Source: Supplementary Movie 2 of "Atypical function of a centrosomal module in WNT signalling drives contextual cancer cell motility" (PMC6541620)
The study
The authors use MDA-MB-231 human breast cancer cells, stimulated with active conditioned medium (ACM, containing exosomes) from L cell fibroblasts, and test what part centrosomes and their proteins play in cell movement.

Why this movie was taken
Cells stably expressing GFP-CETN2, a marker of centrioles, were grown for 5 days with or without centrinone, a PLK4 inhibitor used to deplete centrioles over successive divisions. The two populations were then mixed and stimulated with ACM, so both could be filmed together. Single greyscale panel, presumably the GFP-CETN2 signal. Blue and green dots and lines are tracks of two cells; the available text does not say which colour goes with which treatment, nor identify the bright ringed spot. Printed clock 0 to 960 min, 97 frames, so about 10 min per frame. Scale bar 50 µm.

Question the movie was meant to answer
How do cells with and without centrioles compare in shape and movement in ACM?

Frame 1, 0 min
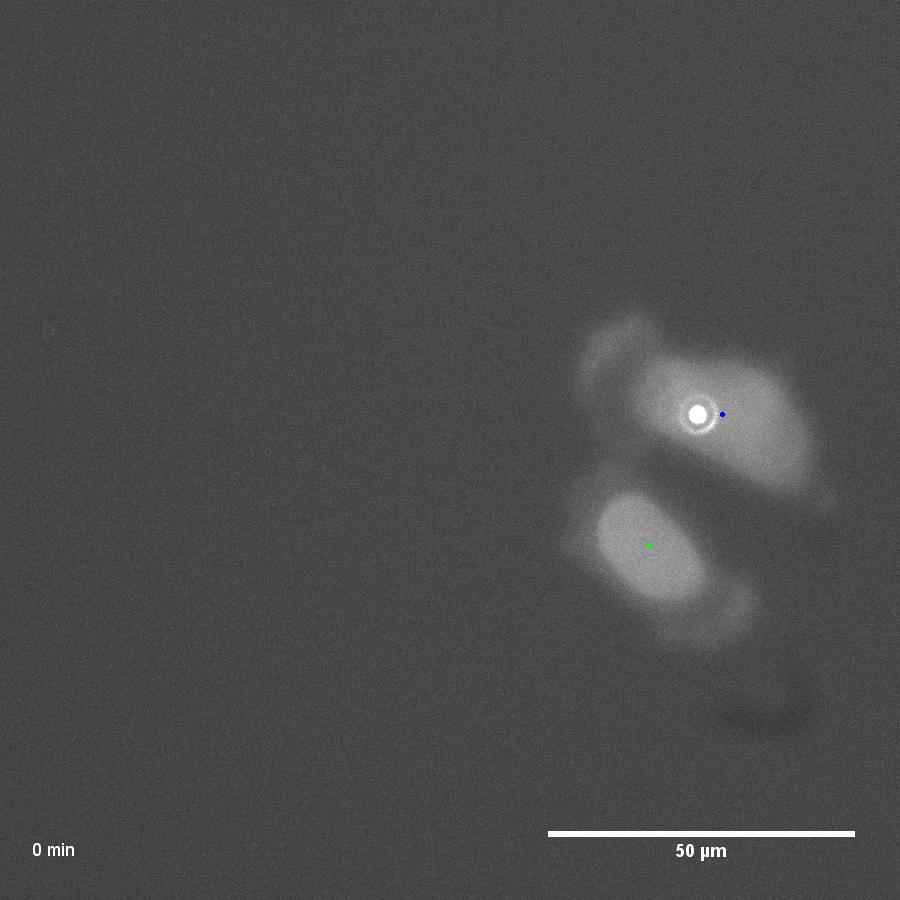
These are MDA-MB-231 breast cancer cells, which crawl by pushing out an actin-rich front, adhering, and pulling the nucleus and rear along with myosin contraction. The centrosome, a pair of centrioles in a protein matrix, normally nucleates microtubules and helps orient traffic toward the front. PLK4 starts centriole duplication, so under centrinone the existing centrioles are shared out over successive divisions until many daughters have none. In earlier work, fibroblast exosomes acquired Wnt11 inside breast cancer cells and promoted their protrusion and motility (described in PMC11720052). Mixing the two populations asks whether that response needs centrioles.

At the start, two neighbouring cells are already spread. One has a smooth oval cell body about 25 by 16 µm, evenly filled with GFP-CETN2, and fainter, thinner cytoplasm extending from both ends, with no discrete centriolar spot. The nucleus probably lies inside that oval, but no nuclear edge is resolved. The diffuse signal is expected, because most centrin-2 is in the cytoplasm and nucleus rather than at the centrosome (PMC3737541). The other cell has a broader, blurrier body, a faint curved margin that is probably a thin lamella or ruffle, and one intense ringed spot. Saturated and about 3 µm across, that spot is far larger than a centriole; it could be defocused centrosomal signal, an aggregate or debris. A missing spot could also mean centrioles out of focus, so I would not assign treatments yet. One frame cannot show direction or speed.

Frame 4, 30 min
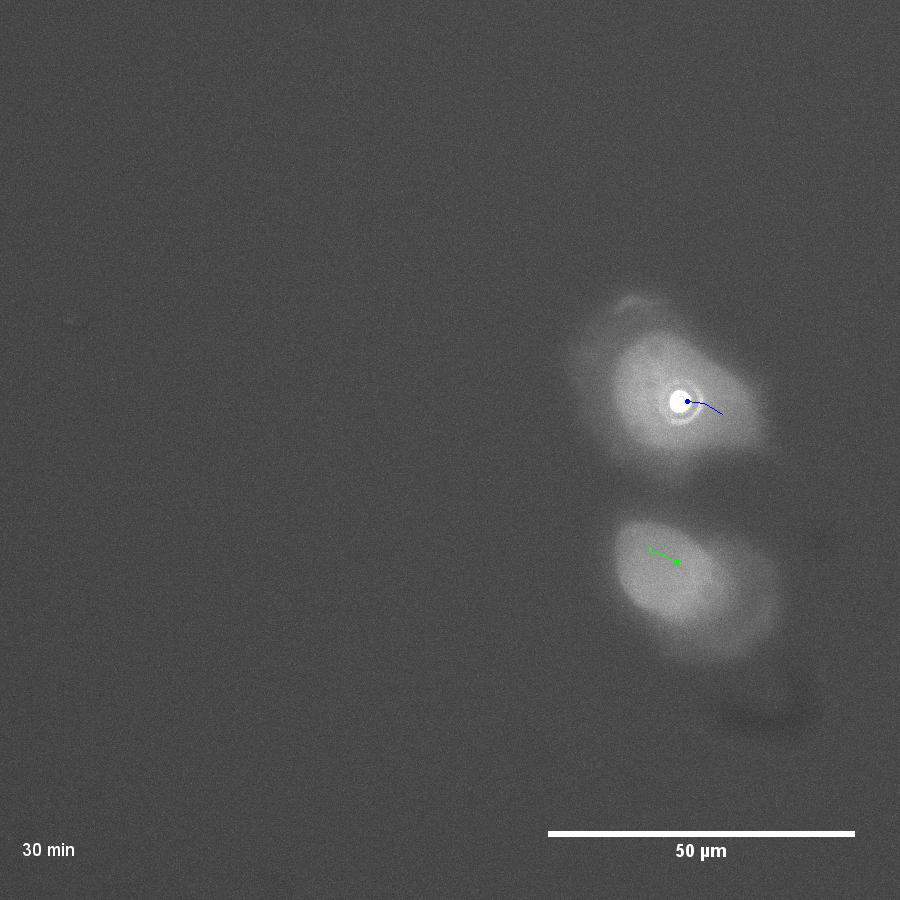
Both cells have polarised and begun crawling in opposite directions. The ringed-spot cell moves mainly by pulling in its rear: the thin tail disappears within the first 10 min and the rear margin shortens by roughly 10 µm by 30 min, probably through adhesion release and myosin contraction. The faint lamella at its opposite end advances only a little, so the cell becomes more compact as its tracked position shifts about 6 µm.

The neighbour changes from cytoplasm at both ends to a single front. It withdraws the side facing the other cell while a broad lamella spreads at the far end, and its thick cell body follows. Most of its roughly 5 µm tracked shift comes in the last 10 min. The cells' faint margins lay close at the start, so this separation could be contact inhibition, though independent polarisation would look the same.

The ringed spot travels with its cell, suggesting it is inside or attached, but this does not identify it as a centrosome.

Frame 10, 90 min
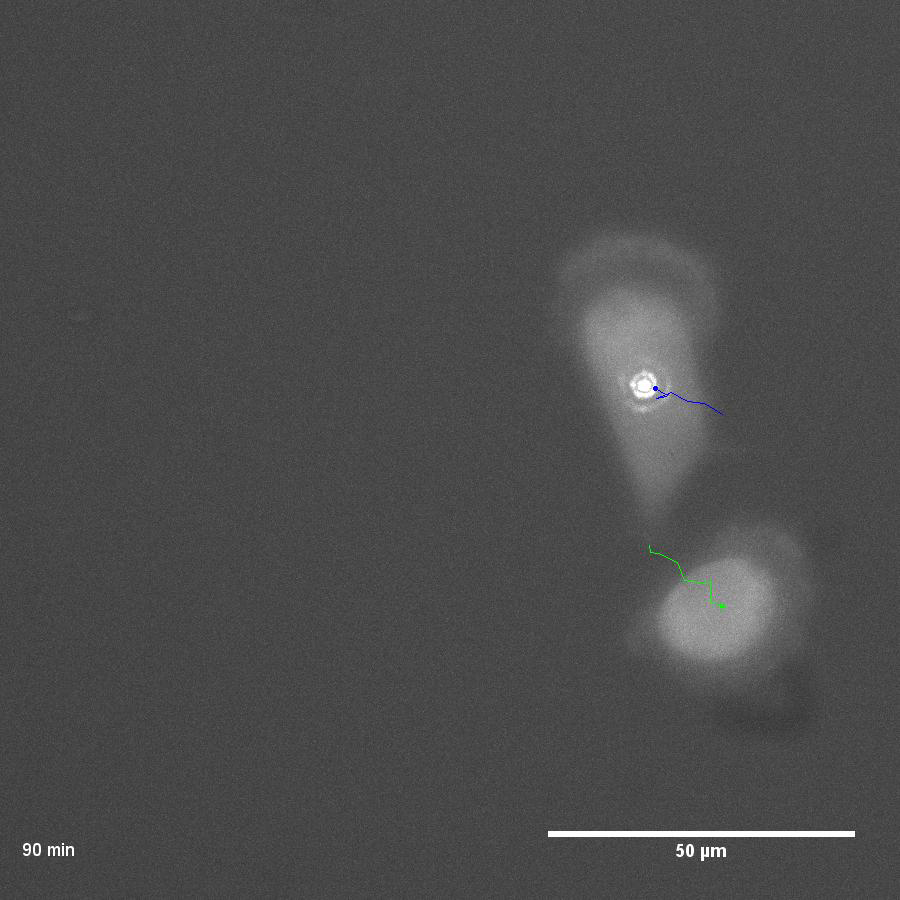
The ringed-spot cell is now stretching more than travelling: its front and rear have separated faster than its body advances. A broad, fan-shaped lamella with a faint curved rim, probably an actin-rich ruffle, advances about 10 µm. Its rear first puts out small protrusions toward the neighbour, then narrows late to a tapered tail, leaving the cell nearly 50 µm long. The tracked position gains about 6 µm, mostly by 50 min, then wavers. Rear adhesions may be holding while the front pulls, with little net contraction.

The neighbour stays compact and moves about 10 µm in uneven steps. Its lamella shifts from the far side to the flank, so its polarity appears less stable.

Those rear protrusions, with the tail ending close to the neighbour, weaken contact inhibition as the reason for separation. The spot stays mid-body while its rings break up, favouring an optical origin for the rings; neither feature identifies centrioles or treatment.

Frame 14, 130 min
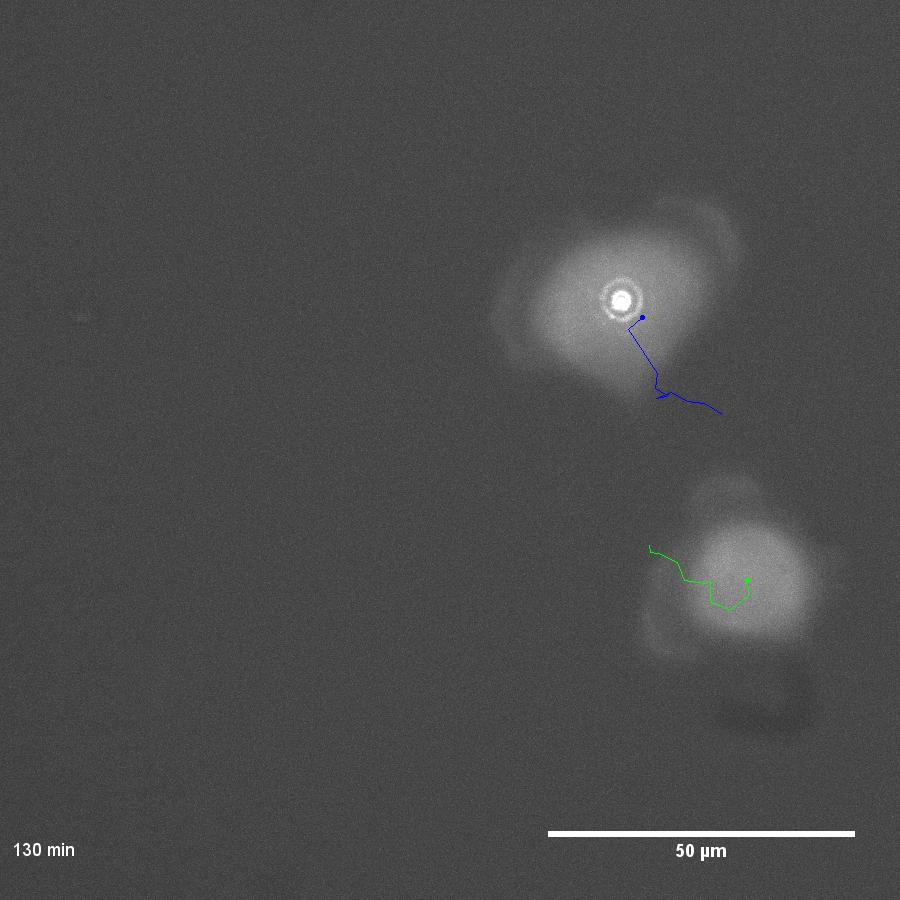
The ringed-spot cell finishes the crawling cycle it had stalled in: its anchored rear lets go and the body catches up with the front. The tail draws in about 15 µm by 110 min while the leading rim barely advances, which points to rear adhesions giving way under myosin tension; retraction then slows. The cell becomes broad and blunt, and by 130 min its single fan has split into two lamellae on opposite flanks. These fronts may be competing for direction. Its track seems to trail the body by about one frame, so its earlier pause may have been slightly mistimed.

The neighbour keeps moving but does not hold one front. Its lamella sweeps round to face the departing cell, then resolves into two lobes, one still facing that cell and one on its trailing flank, while its path curls back. Extending toward the other cell further weakens lasting contact repulsion.

Both cells now have divided fronts, so front number alone cannot reveal which lacks centrioles.

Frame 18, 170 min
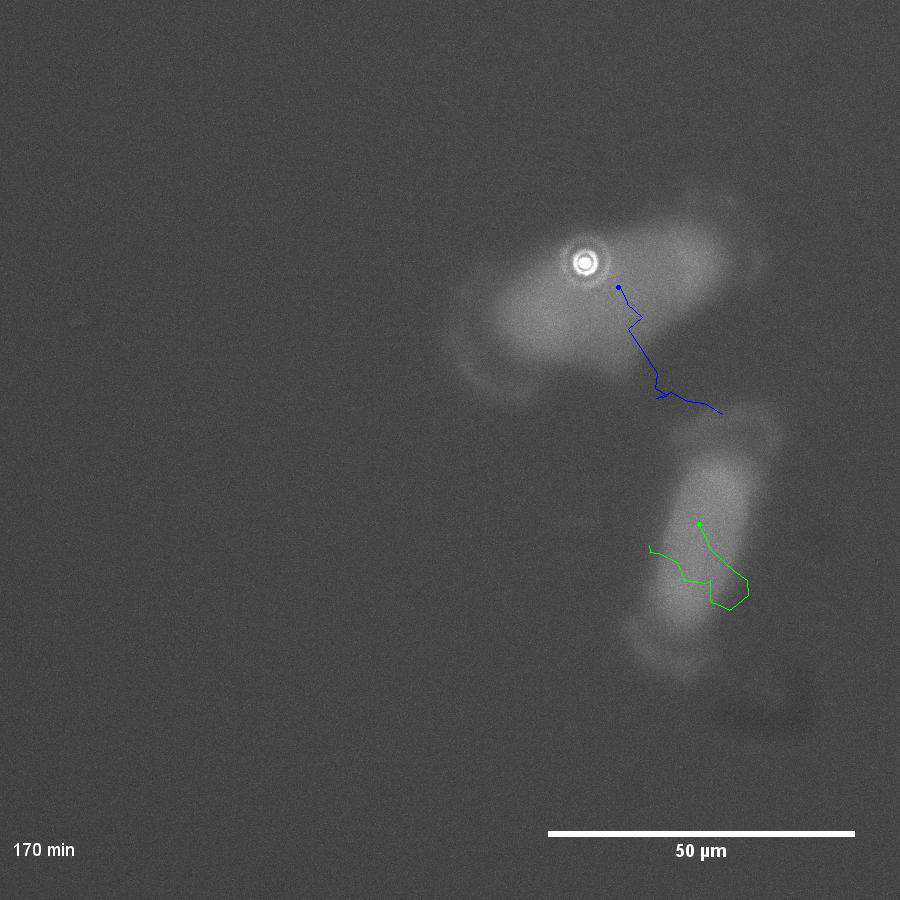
Both cells are now being drawn out between two opposing fronts, which supports the earlier idea of competing lamellae. The ringed-spot cell keeps its two fans, and its body stretches between them from about 30 to 40 µm, the fan on the side away from the neighbour gaining more ground. A thin tail reaches toward the neighbour at 140 min and is gone by 150, so rear retraction continues, but the track gains only about 6 µm, mostly across the long axis.

The neighbour changes more sharply: by 160 min its rounded body has become a rod about 30 µm long and 13 µm wide. It withdraws a brief side extension while the lobe facing the other cell advances about 10 µm and the opposite lobe largely holds. Traction at both ends and lateral myosin contraction probably narrow it. Its track moves about 12 µm.

The spot, with its rings clear again, has moved to the body's margin. That weakens a central centrosome reading without excluding it.

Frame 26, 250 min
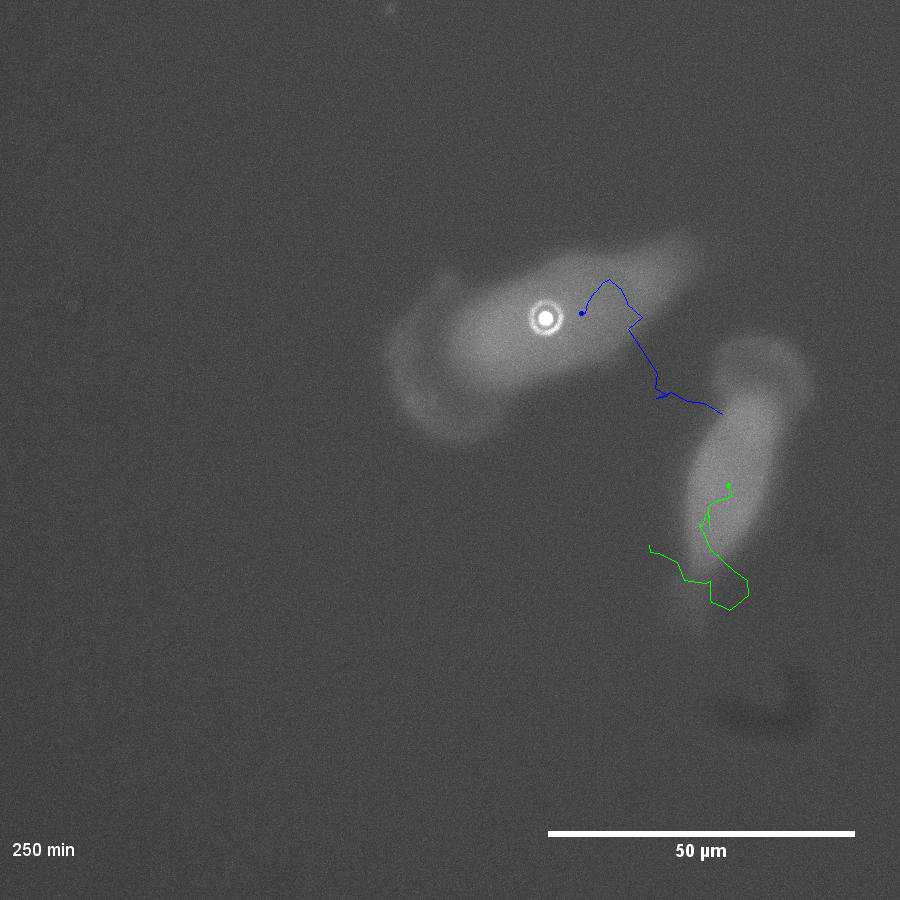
Both cells break their tug-of-war: in each, one front wins and the losing end becomes a tail. The ringed-spot cell does this gradually. Its fan away from the neighbour advances about 9 µm, while the opposite fan shrinks to almost nothing by 200 min, reappears weakly at 210-230 min, then gives way to a tapered rear. Its track turns toward the winning front.

The neighbour resolves later and more abruptly. Two opposing lamellae stretch it to nearly 60 µm by 220 min; then, between 240 and 250 min, the lobe away from the other cell collapses to a faint tail and the body shortens and thickens into a spindle. Such sudden recoil suggests adhesions failing under stored tension, probably with myosin contraction. Its winning lamella has advanced about 11 µm.

The spot jumps about 8 µm from the margin inward in the last 10 min, about twice as far as the body shifts, so it moves partly independently of the bulk cell; this does not identify it. Both cells can restore one dominant front, so this does not reveal the treatment either.

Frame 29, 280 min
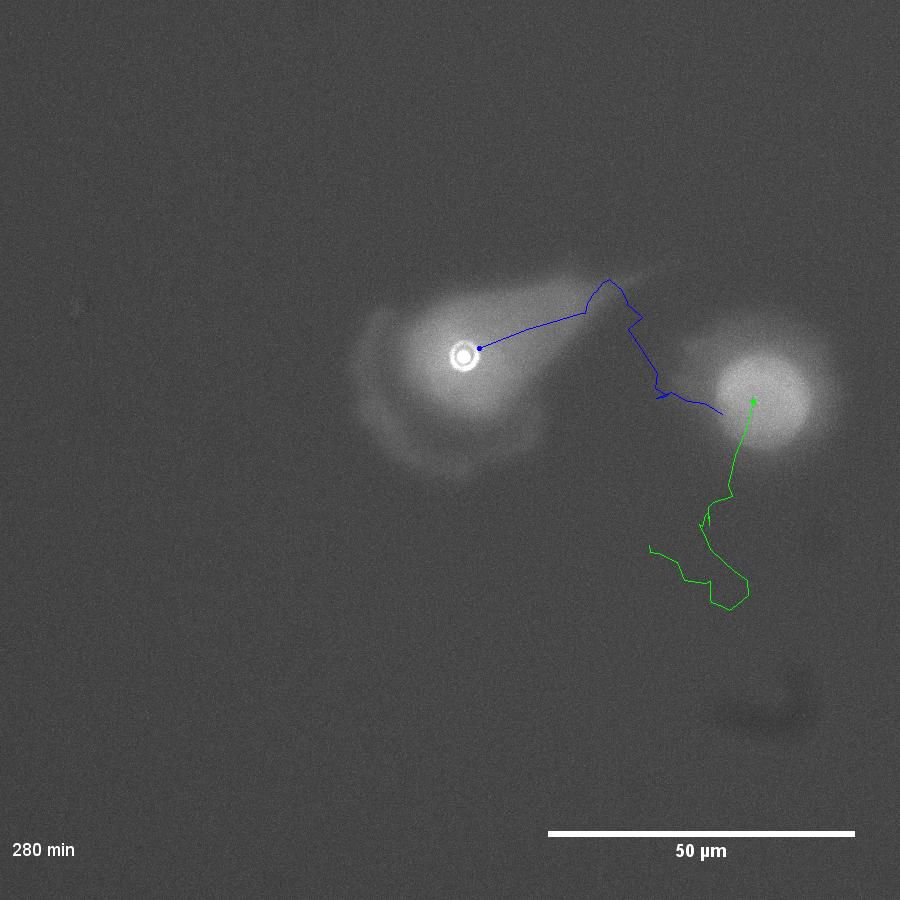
Both cells now turn their newly won polarity into net travel, mainly by bringing up the rear. In the ringed-spot cell, the rear withdraws by about 15 µm, leaving only a thin tail that is probably a retraction fibre. Its leading rim gains about 7 µm and broadens round one flank, suggesting a turn. The track advances about 18 µm, its fastest stretch so far, while the spot moves about 15 µm, mostly after 260 min, and stays near the front of the body.

The neighbour completes its recoil by 260 min: the remaining tail is gone and the body has shortened sharply, while its front barely advances. By 280 min it is a brighter, thicker disc about 15 µm across, with its broad lamella reduced to a diffuse fringe and a small extension toward the other cell. Loss of rear adhesion with cortical contraction would explain this. Mitotic rounding is an alternative, but no spindle poles or division are visible. Its track has moved about 14 µm, partly because the body contracted toward its front.

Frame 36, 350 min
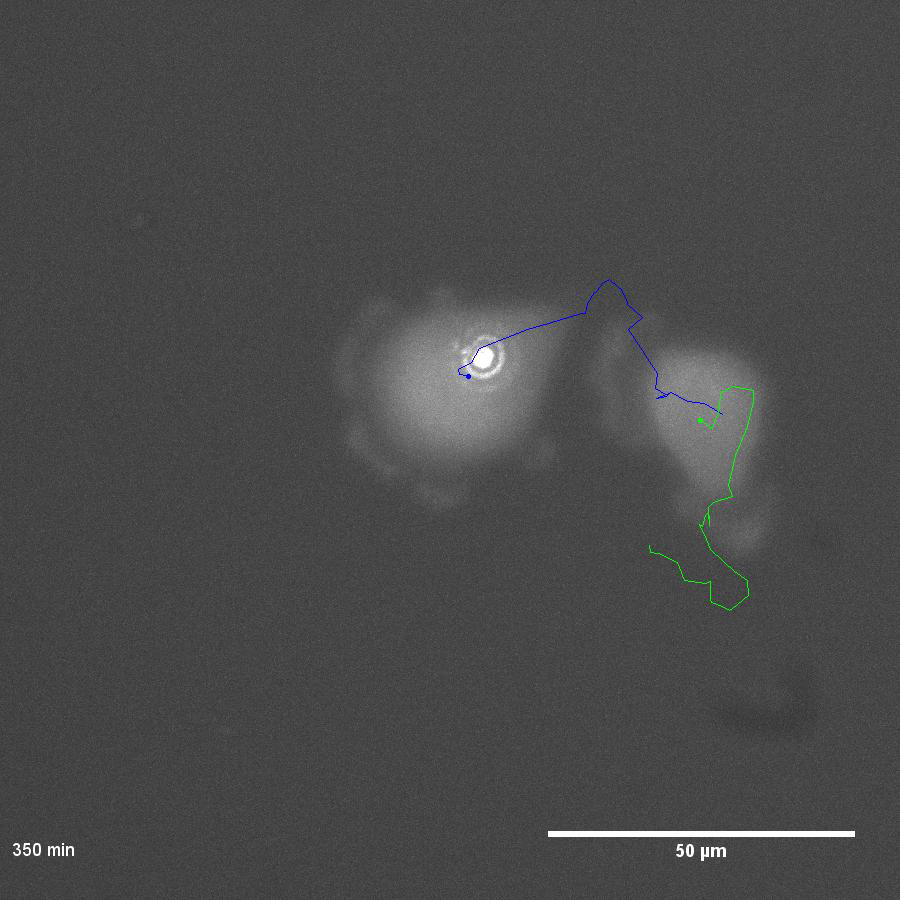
The two cells swap roles: the ringed-spot cell loses its single front and stalls, while the neighbour respreads and turns back. The stalled cell's broad lamella breaks by about 320 min into small lobes round much of its margin. Its body still spreads roughly 5 µm into the old lamella, but its rear stays tapered until about 340 min and then blunts, and the track gains only about 5 µm. Protrusion probably continues without a dominant site, so traction is split.

The neighbour re-forms a lamella toward the other cell by 290 min while its body is still a bright, thick disc. It then flattens progressively, dimming from about 300 min as the cell spreads. A second lobe appears by 330 min back along its earlier path, pulling the body into a triangle. Its track hooks round about 9 µm. Respreading as one cell makes mitotic rounding less likely than recoil after detachment.

The spot drifts toward the rear as the body shifts the other way, further weakening a nucleus-linked centrosome reading.

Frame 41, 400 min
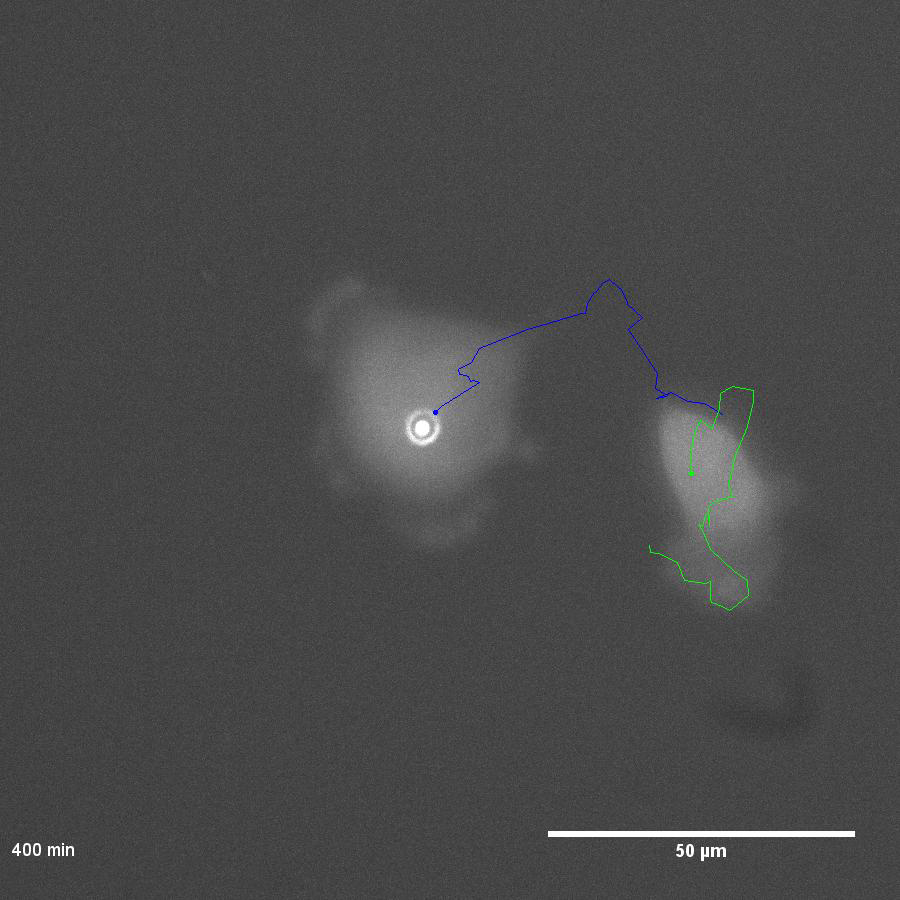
The neighbour now breaks the tie between its two lobes and heads back along its earlier path. The lamella facing the ringed-spot cell persists until about 370 min, then collapses, while the opposite lobe advances about 10 µm. The losing end narrows into a tail and withdraws roughly 8 µm in the last 10 min, and the body shortens and brightens, suggesting adhesion release with myosin contraction. The lamella fades just after nearing the other cell's pointed corner, so contact inhibition regains some plausibility, though no contact is resolved.

The ringed-spot cell partly ends its stall. Its small lobes first merge into a broad rim, then resolve by 380 min into two separate lamellae. The body shifts about 6 µm into the space between them and its rear corner blunts, as if both fronts share traction.

Its spot crosses the cell by about 15 µm between 370 and 390 min, outpacing the body. The track's largest step follows this jump, so the spot may be biasing the tracked position.

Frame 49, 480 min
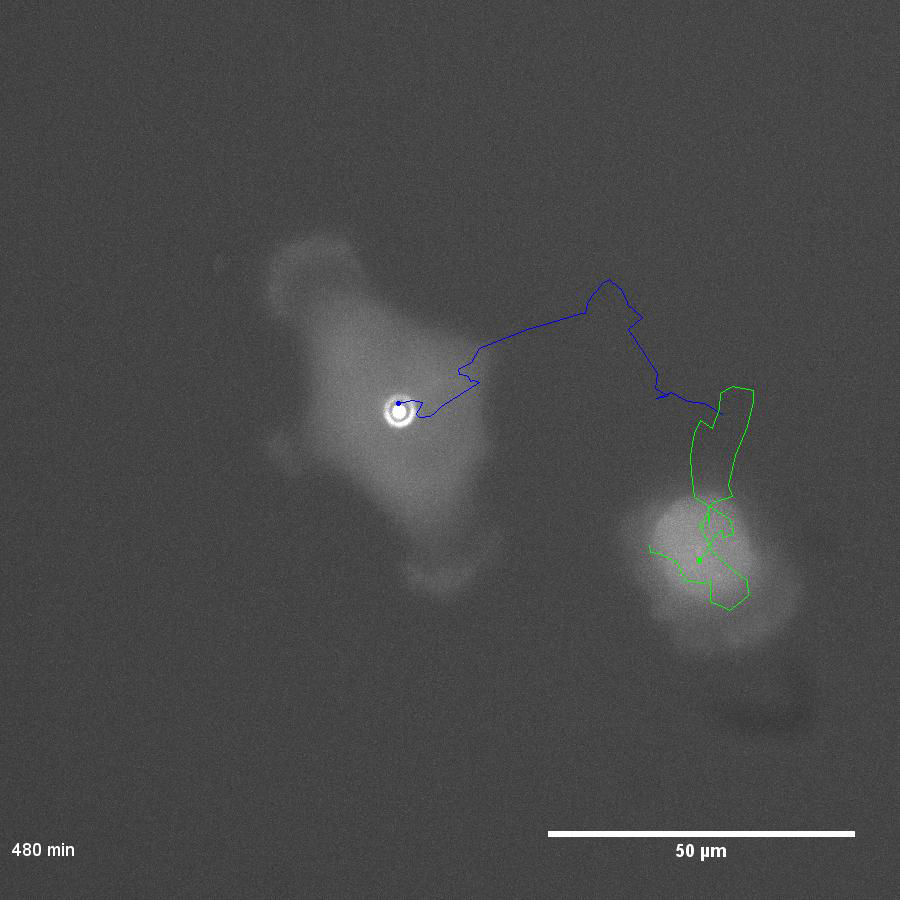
The ringed-spot cell returns to a two-front tug-of-war, while its neighbour uses one broad front and travels. The ringed-spot cell's opposing lamellae both advance, lengthening it rim to rim from about 46 to 63 µm and drawing its broad body into a diamond. Neither front yields, so balanced traction probably explains why its track gains only about 6 µm despite active protrusion.

The neighbour's anchored rear snaps in by about 9 µm by 410 min, gathering the body into a bright disc. A fan-shaped lamella then spreads around its leading half and the side facing the other cell; by 470 min it has swung to the far flank. The body follows more slowly, about 10 µm overall, although its track gains about 14 µm, so this front reorients without collapsing. A second recoil and respreading without division further weakens mitotic rounding. A pinpoint of GFP-CETN2 shows near the middle of the disc at 420 min; it is small enough to be a centriole, but one clear sighting is not enough to say so.

The spot hops about 6 µm at 450 min and returns by 470 min; the track shows a smaller, delayed echo, strengthening suspected tracking bias.

